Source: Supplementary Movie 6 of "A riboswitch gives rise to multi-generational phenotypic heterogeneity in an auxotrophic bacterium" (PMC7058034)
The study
The authors use a fluorescent promoter reporter to study how Lactococcus lactis, a bacterium that cannot make the amino acid methionine, regulates the transporters that import it. The met operon encodes a high-affinity methionine transporter; a second, low-affinity transporter (BcaP) can also import methionine.

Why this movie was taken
It is one of a pair filming a strain whose met operon is disabled by deletion of its native promoter (L. lactis ∆met Pmet-gfp); the companion movie uses 1 mM methionine, this one 10 mM. Green is GFP driven by a copy of the met promoter inserted at a separate, silent chromosomal site, so it reports promoter activity, not the transporter itself. Green fluorescence is overlaid on a greyscale phase-contrast image in a single panel. Washed cells grow on a thin layer of chemically defined medium with agarose at 30 °C. The general methods give one image every 10 min for 20 h; whether this file follows that exactly is unsure. No clock or scale bar is visible in the frames supplied.

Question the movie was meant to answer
Without the high-affinity transporter and with 10 mM methionine, how active is the met promoter over time, and how does it compare from cell to cell?

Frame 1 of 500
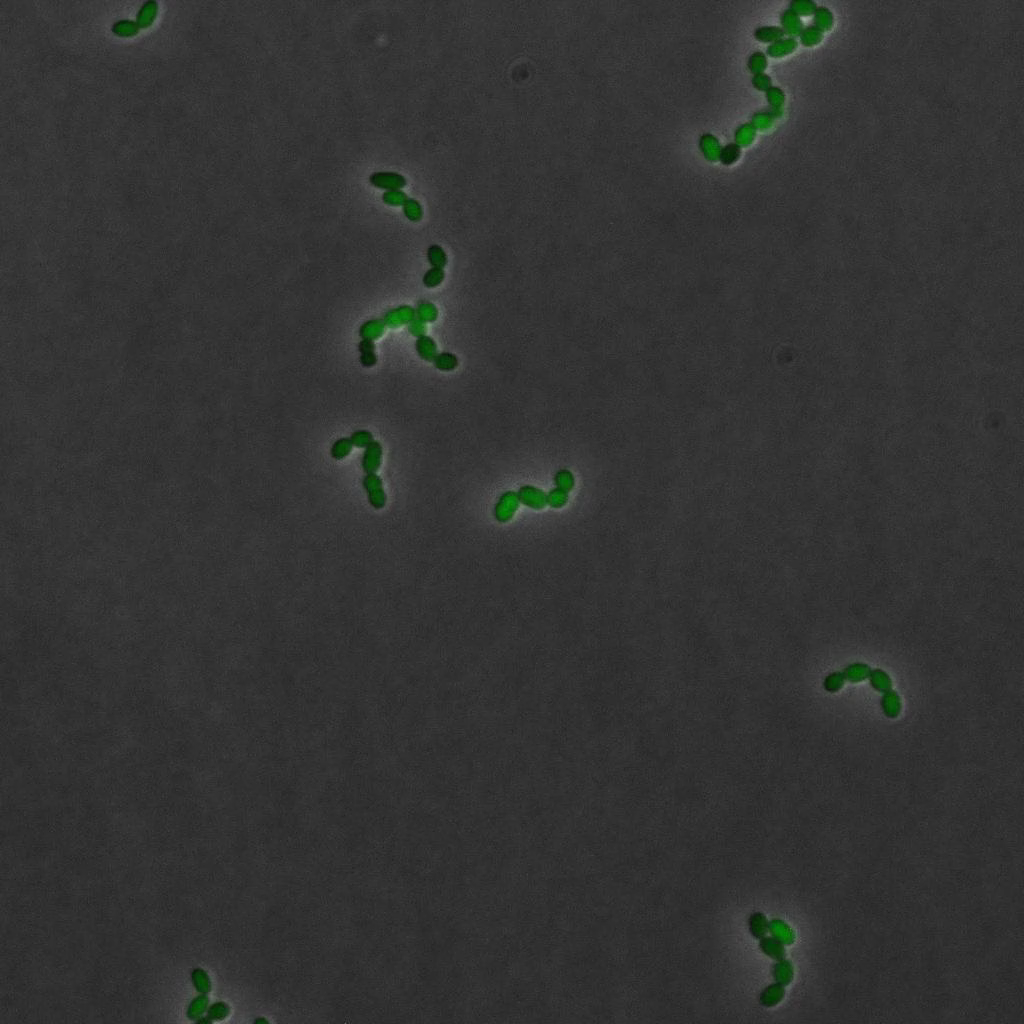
Lactococcus lactis cannot make methionine, so each cell must import it for protein synthesis. Normally the met operon's high-affinity transporter captures scarce methionine, while BcaP, a low-affinity branched-chain amino acid permease, can supply it when it is plentiful. Other work places a T-box riboswitch in the met leader RNA: uncharged methionyl-tRNA lets transcription continue, so the operon is read when methionine runs short inside the cell. Here the native promoter is deleted, leaving uptake mainly to BcaP, and the promoter copy drives GFP without restoring the transporter. The test is whether 10 mM methionine outside keeps enough inside to quiet the promoter, and whether all cells respond alike.

The founders are ovoid cocci in pairs and short chains, several pinched at midcell, so they were caught part-way through division. Every cell carries some GFP, but unequally: in one chain bright cells adjoin a nearly dark pair at its end. Chain mates are probably close relatives sharing the same medium, which points to differences between cells rather than local supply. GFP is usually long-lived, so this first frame probably records promoter activity before and during washing; growth will show whether it is diluted or replenished.

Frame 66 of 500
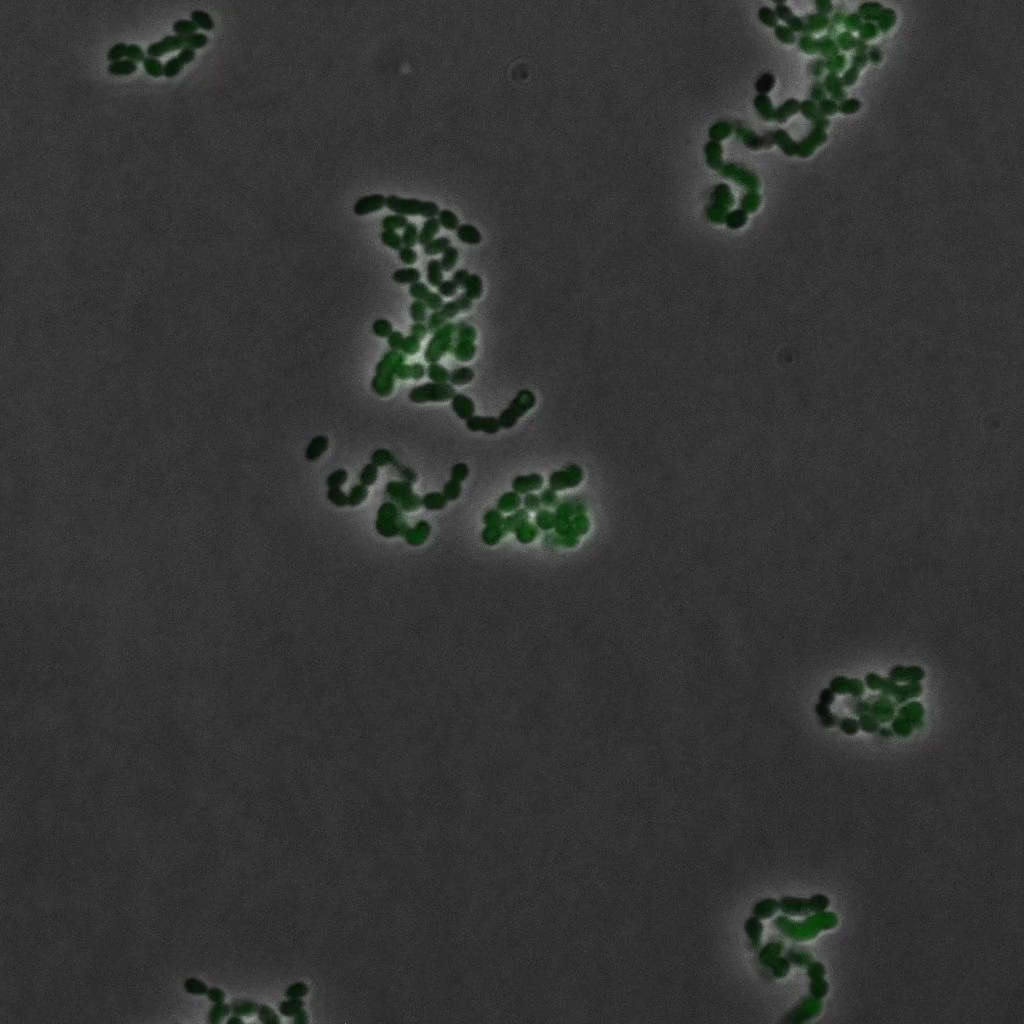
These methionine auxotrophs are growing without the high-affinity transporter, so they must be importing methionine through BcaP, the only route left in this mutant (PMC7375092), whose low affinity matters little at 10 mM. After an early lag, division picked up and families went through about one and a half doublings; the four-cell chain did best and is now a cluster of roughly sixteen. Daughters stay attached, so lengthening chains buckle and fold into clumps.

GFP per cell falls more than twofold while total GFP in the fully visible families rises only about a quarter. So most of the dimming is dilution of stable, inherited GFP, with little net synthesis from the met promoter. One bright founder elongated without dividing until late and dimmed more slowly than its dividing neighbours.

Dilution cannot explain losses in the upper family's chain. One end compartment and a cell farther along went dark abruptly around frame 26, and a bright cell lost all its GFP between frames 55 and 59 yet stayed phase-dark. Leakage through a failed membrane is the likeliest cause. Two nearly dark founders also barely grew, so some dark cells are probably damaged rather than promoter-off.

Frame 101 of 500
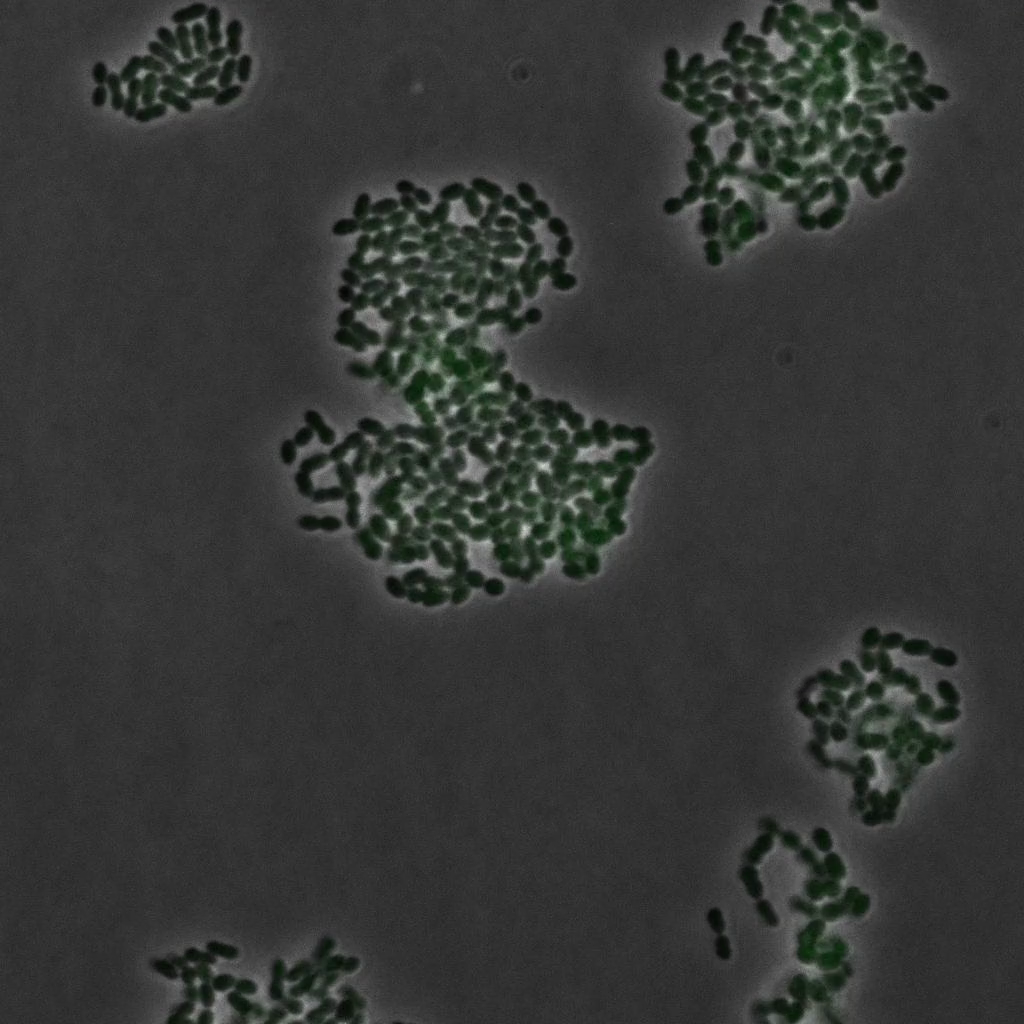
The cells are now in sustained growth, so methionine is still entering fast enough for protein synthesis without the high-affinity transporter. The small family of about a dozen cells has grown to roughly 35, about one and a half doublings. Growing families have met and merged, and parts of the heaped clumps have spread into single-layer sheets as dividing cells push their neighbours outward.

GFP per cell falls by about a third, most clearly across the sheets, and no family visibly brightens. Dilution still outpaces synthesis, but it is no longer alone: total GFP in the central families rises by about half while their area doubles. The met promoter is therefore probably weak rather than silent, as expected if methionyl-tRNA stays mostly charged, although cellular autofluorescence could supply some of the gain.

Dimming remains uneven. A bright pocket persists at the junction of two merged families, where cells appear to have multiplied less than the dim sheet above. Slower dilution of inherited GFP is the simplest explanation, although stronger promoter activity remains possible, and overlapping cells there exaggerate the brightness.

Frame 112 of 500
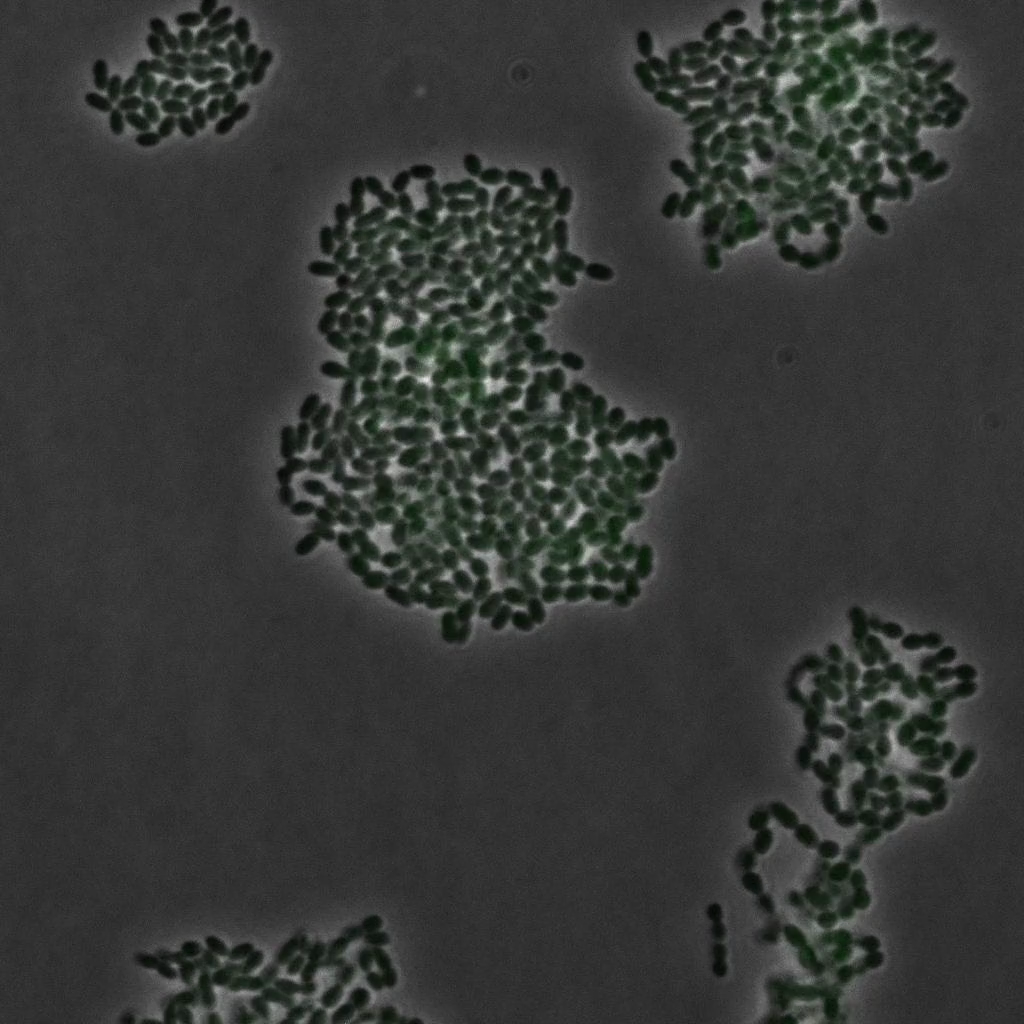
The cells keep growing without the high-affinity transporter, so methionine supply, probably through BcaP, still supports protein synthesis. The interval covers roughly half a doubling: the small family rises from about 35 cells to the mid-40s, and the isolated short chain lengthens by about a third. Dividing cells push their neighbours outward, filling much of the notch between the merged families and drawing the looped chain at the margin closer to the sheet. Below them, two further families have joined through a thin bridge of cells.

GFP per cell fades by roughly a tenth, most visibly in the brightest places, including the sheet's bright margin and the pocket at the junction. Unstacking of overlapped cells also lowers the signal there. Total GFP nevertheless rises, about half as fast as the area covered by cells, so cells dilute inherited protein while adding a little of their own. No lineage visibly switches on. This fits 10 mM methionine keeping the met promoter weak, but does not fit complete silence unless autofluorescence makes up the increase.

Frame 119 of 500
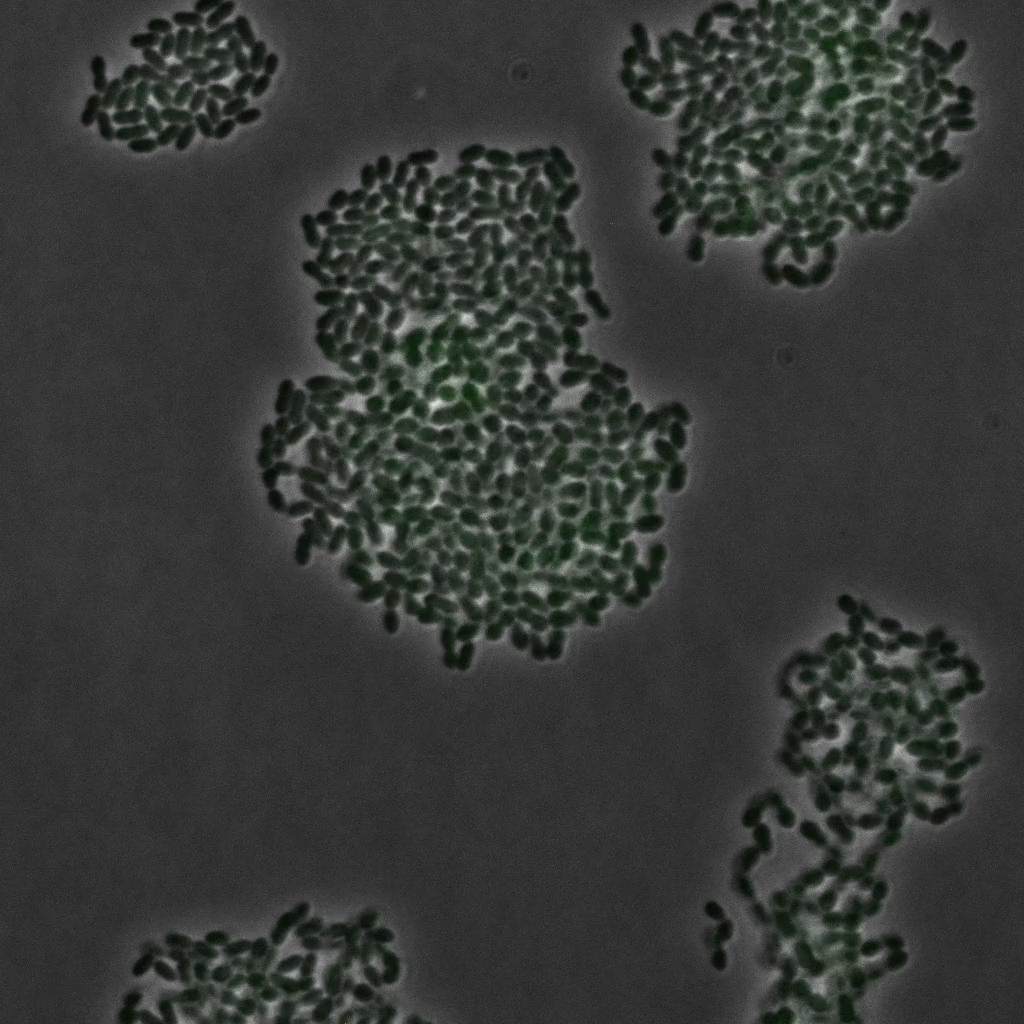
The cells continue to grow and divide, so methionine still enters fast enough without the high-affinity transporter. The small family rises from the mid-40s to the mid-50s, and the merged families fill more of the notch between them. Division pushes on chains still joined end to end: the isolated chain kinks between its cells, while the looped chain opens late in the interval, probably where two daughters separated under that strain.

GFP per cell changes little, because total GFP now rises almost as fast as cell area: weak synthesis nearly balances dilution. The brightest area of the large family at the upper edge fades as its heaped cells flatten into a sheet, which also reduces overlap. A few brighter cells persist at the junction and near the sheet's margin, with no new bright lineage, again consistent with a weak met promoter. The isolated chain and small family are dark despite having few cells. The small family's visible founders began with ordinary GFP, so starting level does not explain its dimness; less overlap, extra divisions out of view or lower expression could.

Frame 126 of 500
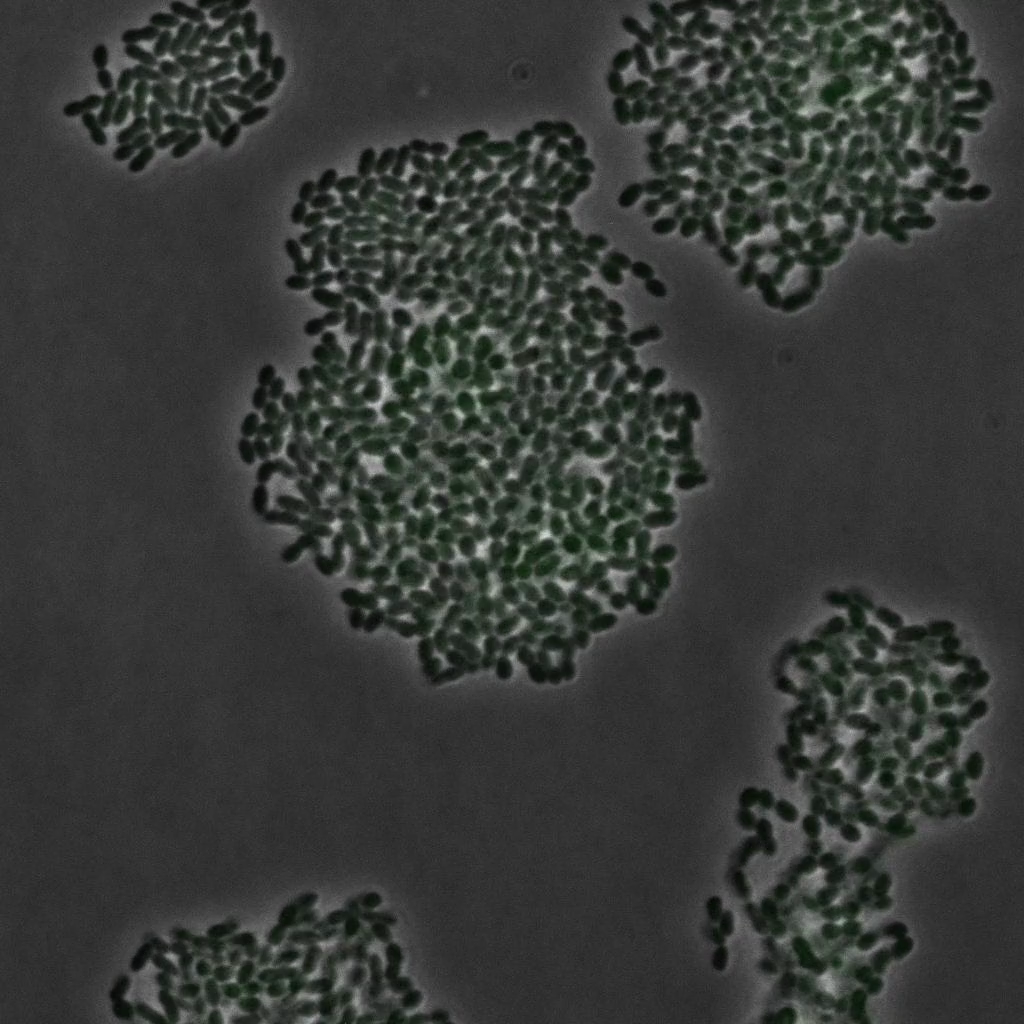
Growth continues at much the same pace, so methionine import still keeps up without the high-affinity transporter. The small family gains roughly ten cells and now reaches the edge of the field. Dividing cells in the merged families fill most of the notch between them on one side, and the crowding pushes short chains out from the margin there.

One cell in the upper sheet becomes a compact, very dark spot as its GFP drops from above its neighbours' level to below it. A cell squeezed upright would look dark but should keep its GFP, so acute damage, with leakage or loss of cytoplasmic pH, is at least as likely.

Across the field, GFP per cell stops falling: total GFP rises in step with cell area, so synthesis from the met promoter now matches dilution. The families near the lower edge brighten slightly, while the junction and the large upper family do not. The remaining bright cells lie together, as expected if daughters stay beside their mother and share her GFP. Slow dilution or weak local expression could each maintain that modest difference.

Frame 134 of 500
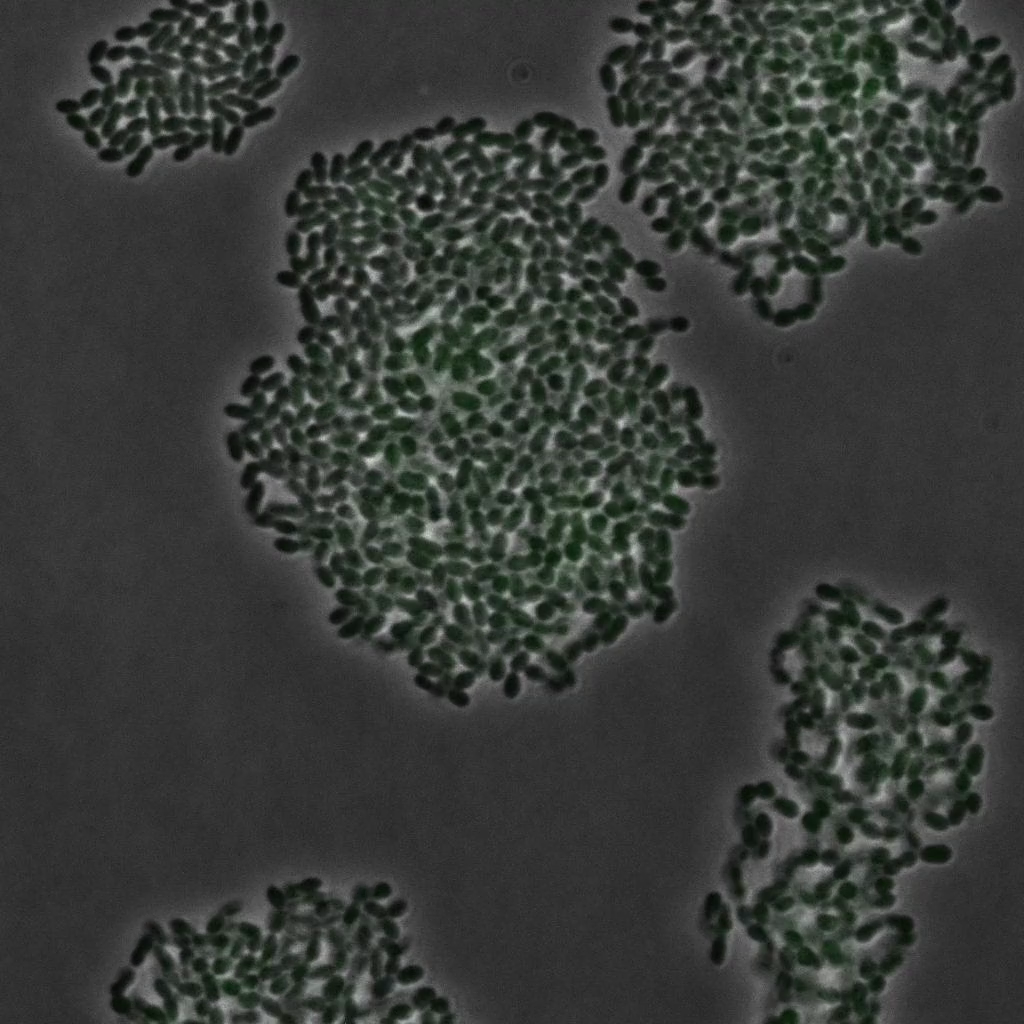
The cells keep dividing without the high-affinity transporter, but growth starts to slow: covered area rises at little more than half the previous rate. The small family gains only a few cells to ten, and the central merged families swell until their upper flank nearly touches the large family beside it. Daughters that stay joined make growth uneven at the edges: in that large family a chain bows outward and a gap opens behind it, probably because the chain lengthens while held at both ends.

GFP now rises in every family rather than in one lineage. Total GFP grows by about a fifth against a tenth for cell area, so GFP per cell climbs nearly a tenth, and the glow spreads across the sheets. With division slowing, even steady weak expression would dilute less and accumulate. The gain per unit of cell area also looks somewhat faster than before, so a modest rise in met promoter activity is possible. Thickening layers could add light. A field-wide change fits a shared growth-phase effect better than a lineage switching on.

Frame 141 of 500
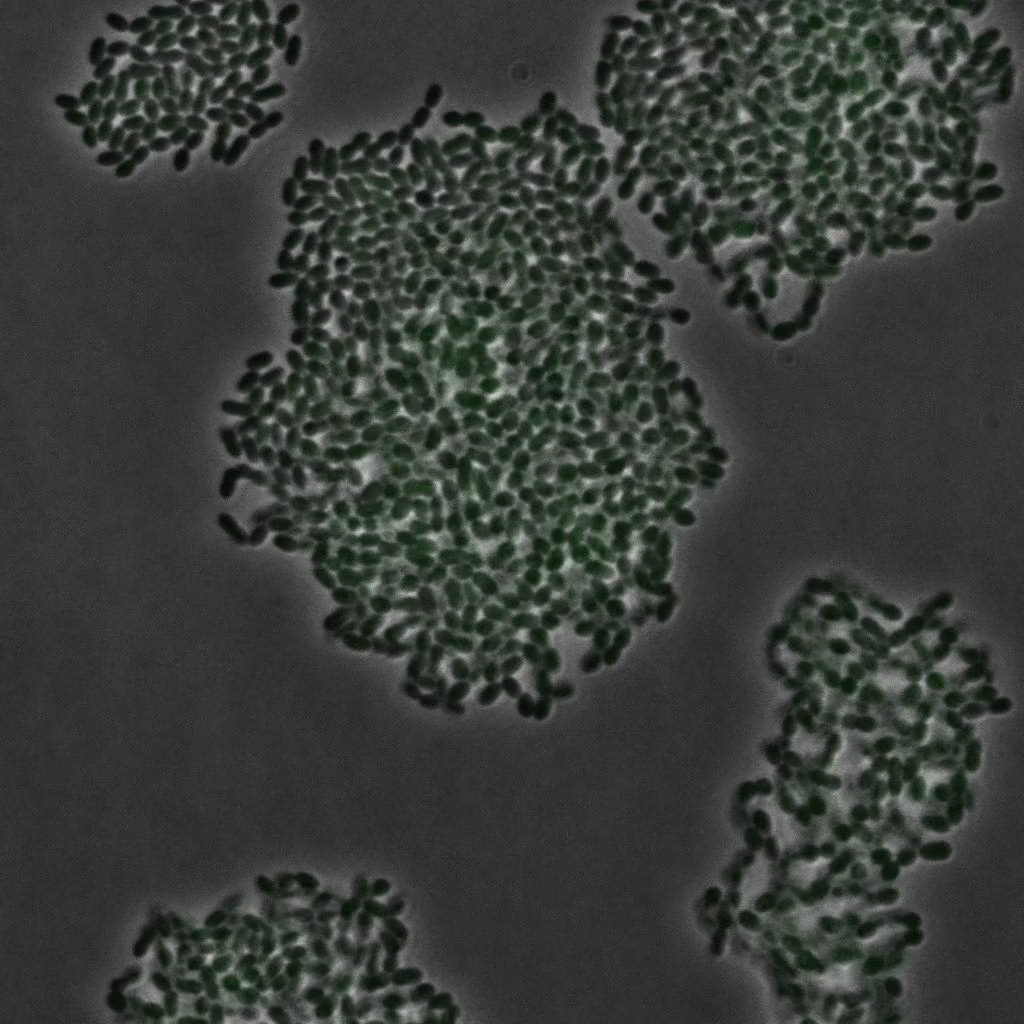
The cells grow more slowly again, and crowding now shapes the families more visibly. The central sheet has come into contact with the large family beside it. Pressure from division finds outlets at the margins: a short chain is pushed out of the sheet's upper edge early in the interval, and a bowed chain on its flank later opens, probably because two joined daughters finally parted. Inside the sheet more cells show small, round profiles, as if tilted upright under pressure. The very dark cell in the upper sheet stays dark, round and poorer in GFP than its neighbours, so damage remains likely there.

GFP per cell climbs further and reaches a local maximum near the end of the interval, about 15% above its earlier low across the field, in large and small families alike. The upper sheet, dim before, gains most. Cells therefore make GFP faster than slowing growth dilutes it. The met promoter is thus weak rather than off, and may be slightly more active as growth wanes, although stacking and out-of-focus light could contribute. No single lineage breaks away.

